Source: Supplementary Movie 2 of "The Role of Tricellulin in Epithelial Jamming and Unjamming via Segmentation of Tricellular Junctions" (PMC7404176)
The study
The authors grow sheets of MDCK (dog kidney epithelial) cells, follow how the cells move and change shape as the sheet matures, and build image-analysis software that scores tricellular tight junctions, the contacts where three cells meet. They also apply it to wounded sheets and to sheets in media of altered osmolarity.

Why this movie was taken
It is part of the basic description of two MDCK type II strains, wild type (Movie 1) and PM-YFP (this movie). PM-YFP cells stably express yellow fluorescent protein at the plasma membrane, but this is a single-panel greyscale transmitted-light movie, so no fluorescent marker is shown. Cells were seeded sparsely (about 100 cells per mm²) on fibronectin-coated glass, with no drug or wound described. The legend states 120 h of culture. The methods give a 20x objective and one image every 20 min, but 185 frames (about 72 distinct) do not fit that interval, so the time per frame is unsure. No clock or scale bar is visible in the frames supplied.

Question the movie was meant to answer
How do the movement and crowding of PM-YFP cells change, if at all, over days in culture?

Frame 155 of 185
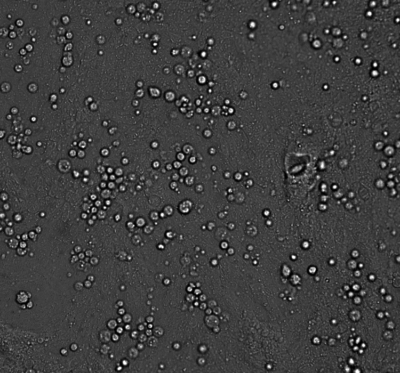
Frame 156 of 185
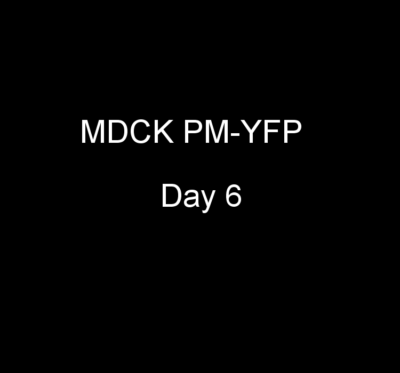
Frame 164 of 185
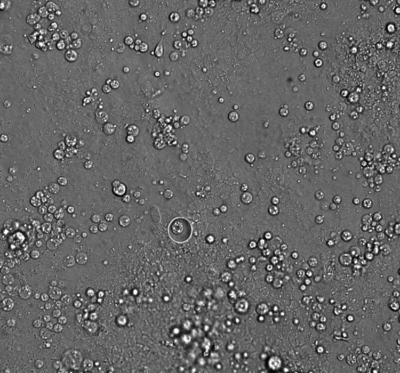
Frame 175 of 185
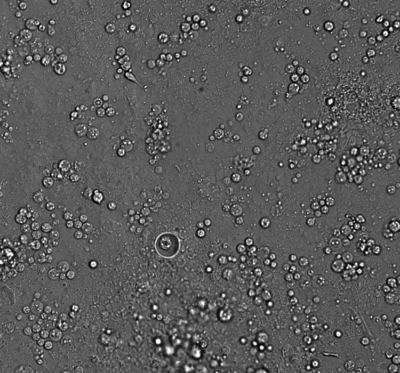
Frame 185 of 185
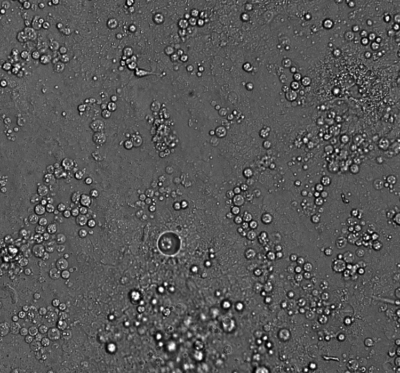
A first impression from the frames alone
A stable fluid-like sphere holds a dead-looking body off-centre and is embedded in the layer. Seen: the sphere has a bright thin rim, a darker even interior and an off-centre granular body with bright specks, similar in texture and size to the dead cells outside. It keeps its size, moves little while dead cells around it rearrange, and gains small spikes along its lower rim by 180-185. Inference: reversed contrast compared with the refractile dead spheres suggests a low-index lumen, such as a giant vacuole or a small closed lumen holding a corpse, and the spikes suggest tissue gripping it. It shares the 'body inside a dark compartment' layout with the day-5 giant cell and could be a later stage of the same process, but nothing shows they are related.

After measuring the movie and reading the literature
Dead-looking body held inside a steady sphere
In one old, crowded sheet of kidney cells, one round dark compartment holding what looks like a dead cell keeps its size throughout the last day shown, as would be expected if one cell had swallowed another, but no membrane, host cell or uptake was imaged.

First, what is missing. Calling this a swallowed cell needs a membrane image, a z-section placing it inside a host, and film of the uptake. A single-plane transmitted-light movie has none of these. The one substitute that could be tested was weak. Texture around the sphere persists above the control median, but 11 of 142, 19 of 134 and 5 of 116 tissue points in three windows do as well or better.

What is seen is one object in one movie. By day six the PM-YFP sheet is littered with more than 300 detected dead-cell spots. Among them lies a smooth sphere with a thin bright rim, a dark even interior and a granular body off-centre. In 22 of 22 frames the rim radius is 12.25-12.5 px, about 2.7 times that of a typical dead cell; the body inside is about dead-cell size. The body's bearing changes by roughly 50 degrees after frame 175 while the rim stays put, as a loose body in fluid might, though tilting is not excluded.

Several measurements weaken the first reader's account. The sphere is fairly still, but not uniquely so: 43 of 161 and 14 of 197 dead cells moved as little. The "spikes" are small dark round spots; they become clearer at the lower rim, yet spots farther out increase too. The interior darkens, but so do halos of dead cells, and the image sharpens. Embedding in the layer is therefore unproven.

The best reading, at about 50%, is a fluid vacuole inside a sheet cell holding a dead neighbour. One day-5 giant cell in the same movie has a dark compartment with a body, but it is less round and cannot be linked to this sphere. A small lumen between cells and one swollen dead cell remain live rivals, the latter being the reader's own refutation case.

The wild-type movie, in 20 sampled frames, has no equivalent; its strongest hit is an ordinary refractile dead cell. The paper's text, Figures 1, 3 and 6, and supplement do not mention or show the object.

The kind of structure is known. The nearest paper opened shows adherent tumour cells with a shrunken inner cell in a large vacuole for over a day; MDCK cells are known to engulf extruded corpses. What is left as new is at most one probable example in this line. Its interest is modest. A z-stack in the YFP channel would settle it.

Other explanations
1. Small closed lumen between several cells with a trapped corpse, about 22%. For: MDCK cells pump fluid; what looks like a dome is in wild type on day 6. Against: that dome is larger, lumpy and out of focus. Untested without z-sections.

2. One swollen dead cell with shrunken contents off-centre, about 18%. For: same layout, it lies among more than 300 detected dead-cell spots, and its stillness and texture registration do not clearly set it apart. Against: about 2.7 times as wide as the median dead cell, and reversed contrast; but contrast also reverses with height. This was the first reader's refutation case and is not excluded.

3. Giant apical-type or signet-ring vacuole with debris, about 6%. MDCK vacuolar apical compartments are microvilli-rich organelles. Only the corpse-like body speaks against.

4. Bubble, droplet or dirt, about 4%. Against: constant size, and a textured body that changes bearing.

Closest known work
NEAREST: PMC5624876 (opened). Entosis in adherent A431 and MCF7 sheets, hourly time-lapse: shrunken inner cell in a large vacuole, last stage over 24 h, inner cell degraded in 9 of 13. Same: layout and long persistence. Differs: human tumour lines, position inside the host proven by electron microscopy, uptake filmed. Left as new: at most one probable example in an untreated MDCK PM-YFP sheet.

PMC5505699 (opened): entosis in adherent human epithelia after Cdc42 loss; wild-type adherent cells can be hosts. Differs: not MDCK, perturbed.

PMC5158079 (opened): MDCK cells around extruded apoptotic cells engulf them into a phagosome with lysosomal features. Same: cell line and corpse uptake. Differs: bacterial infection; no giant clear vacuole in the passages read.

PMC6695441 (opened): 21 of 21 normal cell lines engulf dead cells, kidney included. PMC10907354 and PMC9102690 (opened): reviews of entosis stages. PMC13547361 (opened): vacuolar apical compartments in MDCK, without a corpse in the passages read.

Searches for entosis in MDCK returned no MDCK case; they cover titles and abstracts only.

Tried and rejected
Two tracking runs lost the sphere after frame 171; redone in a check. First ring detector failed its positive control; second timed out; third passed. The claim that tissue is uniquely locked to the sphere was withdrawn after local controls. Interior darkening as biology dropped. Gathering of spots at the rim downgraded. Wild-type day-3 cell with bright bodies rejected as a match: no dark compartment. Pixel size from cell spacing (6.5 px) not trusted. A link between the day-5 cell and the day-6 sphere cannot be tested across the title card.

